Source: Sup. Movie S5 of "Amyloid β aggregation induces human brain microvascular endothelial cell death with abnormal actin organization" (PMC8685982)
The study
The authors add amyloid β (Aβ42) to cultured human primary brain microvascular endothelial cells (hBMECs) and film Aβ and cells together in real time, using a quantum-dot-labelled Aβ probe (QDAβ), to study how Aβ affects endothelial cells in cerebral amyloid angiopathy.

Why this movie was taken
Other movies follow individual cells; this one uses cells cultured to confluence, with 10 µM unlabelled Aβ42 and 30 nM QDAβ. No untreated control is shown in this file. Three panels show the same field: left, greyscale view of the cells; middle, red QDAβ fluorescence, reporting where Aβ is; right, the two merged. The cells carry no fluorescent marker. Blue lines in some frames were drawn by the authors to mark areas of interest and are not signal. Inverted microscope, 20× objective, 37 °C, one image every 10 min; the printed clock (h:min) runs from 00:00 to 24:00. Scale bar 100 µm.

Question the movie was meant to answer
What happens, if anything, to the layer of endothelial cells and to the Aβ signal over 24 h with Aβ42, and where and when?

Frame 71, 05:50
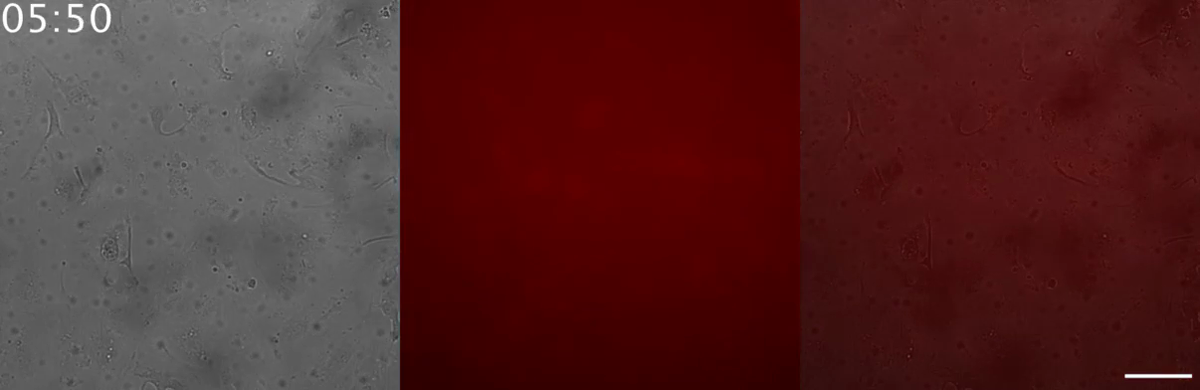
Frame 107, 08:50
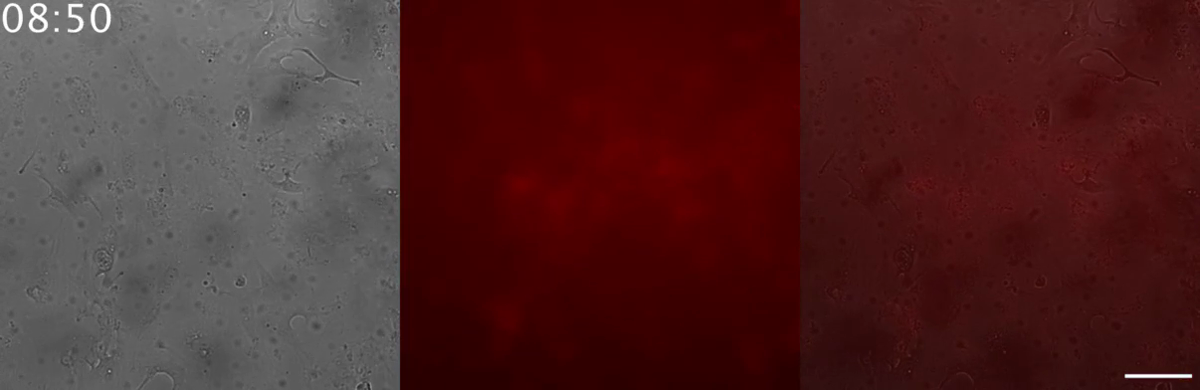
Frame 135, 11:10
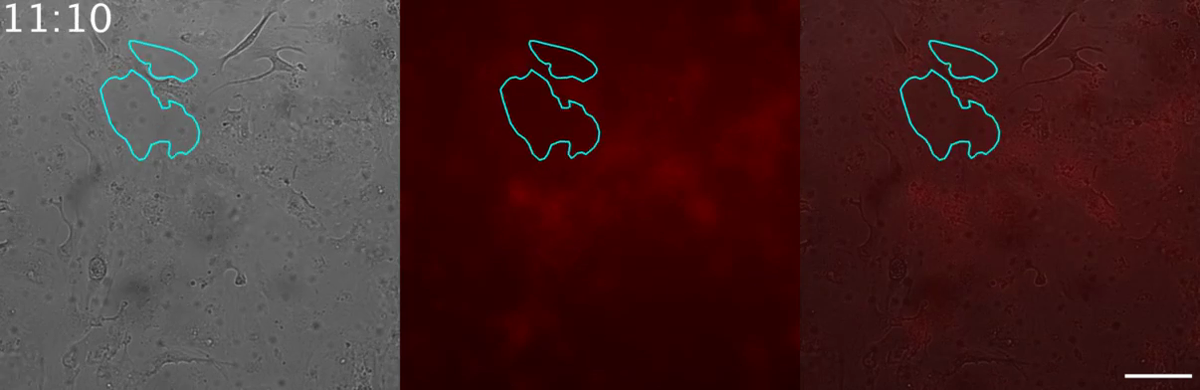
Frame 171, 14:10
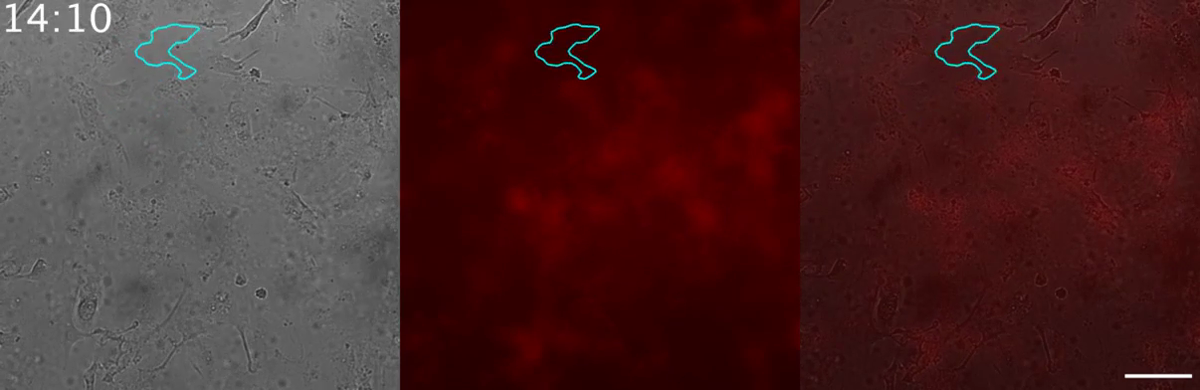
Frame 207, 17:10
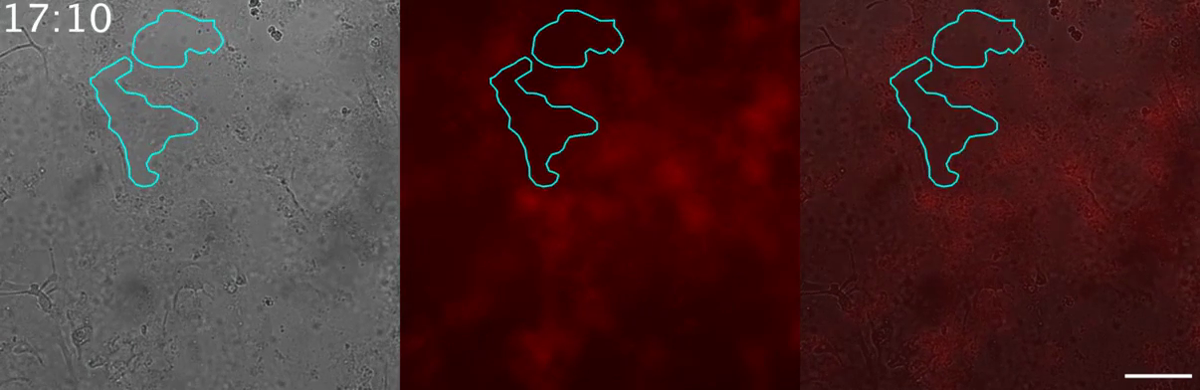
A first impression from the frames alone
The lasting opening is an Aβ-poor zone: deposits brighten around it while its interior stays dim and smooth. Seen: QDAβ patches appear from about 05:30-07:00 and strengthen to 24:00 to the right of and below the area outlined from 11:00, whose interior stays dim and lacks the growing transmitted-light grain. If direct local Aβ load stripped cells off, the brightest places should open first, and they do not. Inference: either cells must be present to capture or nucleate Aβ, so the gap is a negative print of Aβ binding, or loaded cells pull a weaker, unloaded neighbour apart from a distance. Some cell-covered areas are also dim, so Aβ absence alone does not prove the substrate is bare.

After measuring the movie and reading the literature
The outlined hole is an amyloid-poor patch
In one film of one endothelial layer, the area outlined as a hole (1 of 1) was already unusually smooth hours before it was outlined and only later became one of the dimmest zones for the amyloid probe, but without a cell marker or an untreated layer we cannot say that cells had left it or that missing cells caused the dimness.

The decisive tests are missing: this field has no cell marker, and the paper films no untreated confluent layer. Everything below concerns one outlined gap in one field.

What is seen. The first reader's observation holds for that gap. After correction for uneven illumination it reads 37-40 at 24 h against 56-59 in its rim, and none of 600 random placements of its shape is dimmer. But it is not unique: three other, unoutlined zones of equal area are also in the dimmest quarter of the field, one equally dim.

Timing changes the meaning. The footprint was unusually smooth in transmitted light at about 4 h and again from 06:40, though not clearly at 05:30. Its amyloid deficit starts at 6-8 h on the right and lower sides, and only at about 9-12 h on the left and top. When first traced, at 11:00, it was unremarkable in probe brightness. The brightest patches, directly below, stayed closed. Visible local load therefore did not open this gap; invisible oligomers remain untested.

What is inferred. A negative print, with amyloid gathering on and around cells and existing aggregates, is the leading account, at about 45%. Probe and grain become coupled across the field (rho near 0 to 0.64) and are coupled in three of three other amyloid movies (0.46-0.55).

What went against it. Of four other zones that were equally early and smooth, only one became amyloid-poor; of three other dim zones, one had been the grainiest ground in the field. Early texture elsewhere predicts late probe weakly. Bare ground in movie S3 grows grain as well, so grain is partly aggregate, and the outline may follow aggregate-free rather than cell-free ground (about 35%).

The pulling idea has no sustained support. Rim patches did not move outward after 14 h, although a synthetic 3-pixel shift was recovered; an outward 2.8 px at 11-14 h was within noise and not localised.

Source and literature. The paper reports enlarging holes and amyloid around cells; Fig. 3 shows the dim zone without comment or measurement. Figs 4A and S2 show gaps without any amyloid, so the hole cannot be credited to amyloid from this movie. The nearest opened outside paper, PMC10798980, reports oligomers and seeds, not fibrils, opening endothelial gaps. What is left as new is a measurement in one gap that qualifies the authors' reading, not a mechanism.

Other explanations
(a) The outline follows aggregate-free, not cell-free, ground (about 35%). For: grain and red are coupled in 4 of 4 Aβ movies including this one, grain rises on S3 bare areas, smooth ground elsewhere does not reliably stay dim; thin lamellae could lie inside. Against: smoothness precedes red patches; cells seen skirting and crossing the area at 05:30-13:20.
(b) Loaded neighbours pull a weaker cell away (about 7%). For: Aβ-bearing rim; 1 cell in S4 tears beside an anchored patch. Against: rim motion of red patches -0.1 px (14-18 h) and +0.2 px (18-24 h). At 11-14 h it was +2.8 px, outward as the rival predicts, but the gap did not enlarge steadily then (it shrank and re-opened), motion was +2.1 at 40-80 px too, and mean flow noise was 7 px. At 8-11 h flow was inward (-2.3 px; mean flow 12.6 px). Synthetic 3 px control recovered at 2.7-2.9 px. Traction without patch motion not excluded.
(c) Gap independent of Aβ (not exclusive). F-actin gaps occur at 0 µM in Fig. 4A and Fig. S2; zone smooth by about 4 h.
(d) Vignetting, bleaching, display (under 5%): not the main cause, given flat-fielding and placements. Haze from thick out-of-focus aggregate (Fig. 1B, about 1 mm at 20 µM) can shift local values.
(e) Direct visible Aβ load opens the hole: disfavoured in this one gap; unlabelled oligomers untested.

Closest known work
Nearest: PMC8685982 (source, opened in full): same movie; holes and Aβ around cells reported. Left as new: only the measurement that the outlined gap is Aβ-poor, that smoothness precedes this by hours, and that it was unremarkable in red when first traced.
PMC10798980 (opened, passages): Aβ oligomers and seeds open gaps in microvascular endothelial monolayers through VE-cadherin, by non-apoptotic events, after 30 min; fibrils did not. Same: gaps need no large deposits. Differs: junctional gaps; no Aβ-against-gap map in the passages read.
PMC12608137 (opened, passages; same laboratory): QD-imaged Aβ accumulates on and around SH-SY5Y cells. Same: accumulation around cells; differs: no hole.
PMC5327471, PMC7139405, PMC2794548: abstracts only. The group's PC12 study (ref. 19) was not found.

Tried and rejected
Vignetting: rejected by flat-fielding. Chance position: rejected late, not before about 13 h. Early-smooth ground becomes Aβ-poor as a rule: failed outside the gap (1 of 4 discs). Dimness unique to the outlined hole: failed (3 unoutlined dim discs, one equally dim). Outward transport of Aβ: no sustained signal, control recovered. Bare substrate stays grain-free: rejected by S3. Fig. S2 judged by eye only. Searches found no paper mapping QDAβ inside and outside an endothelial hole.

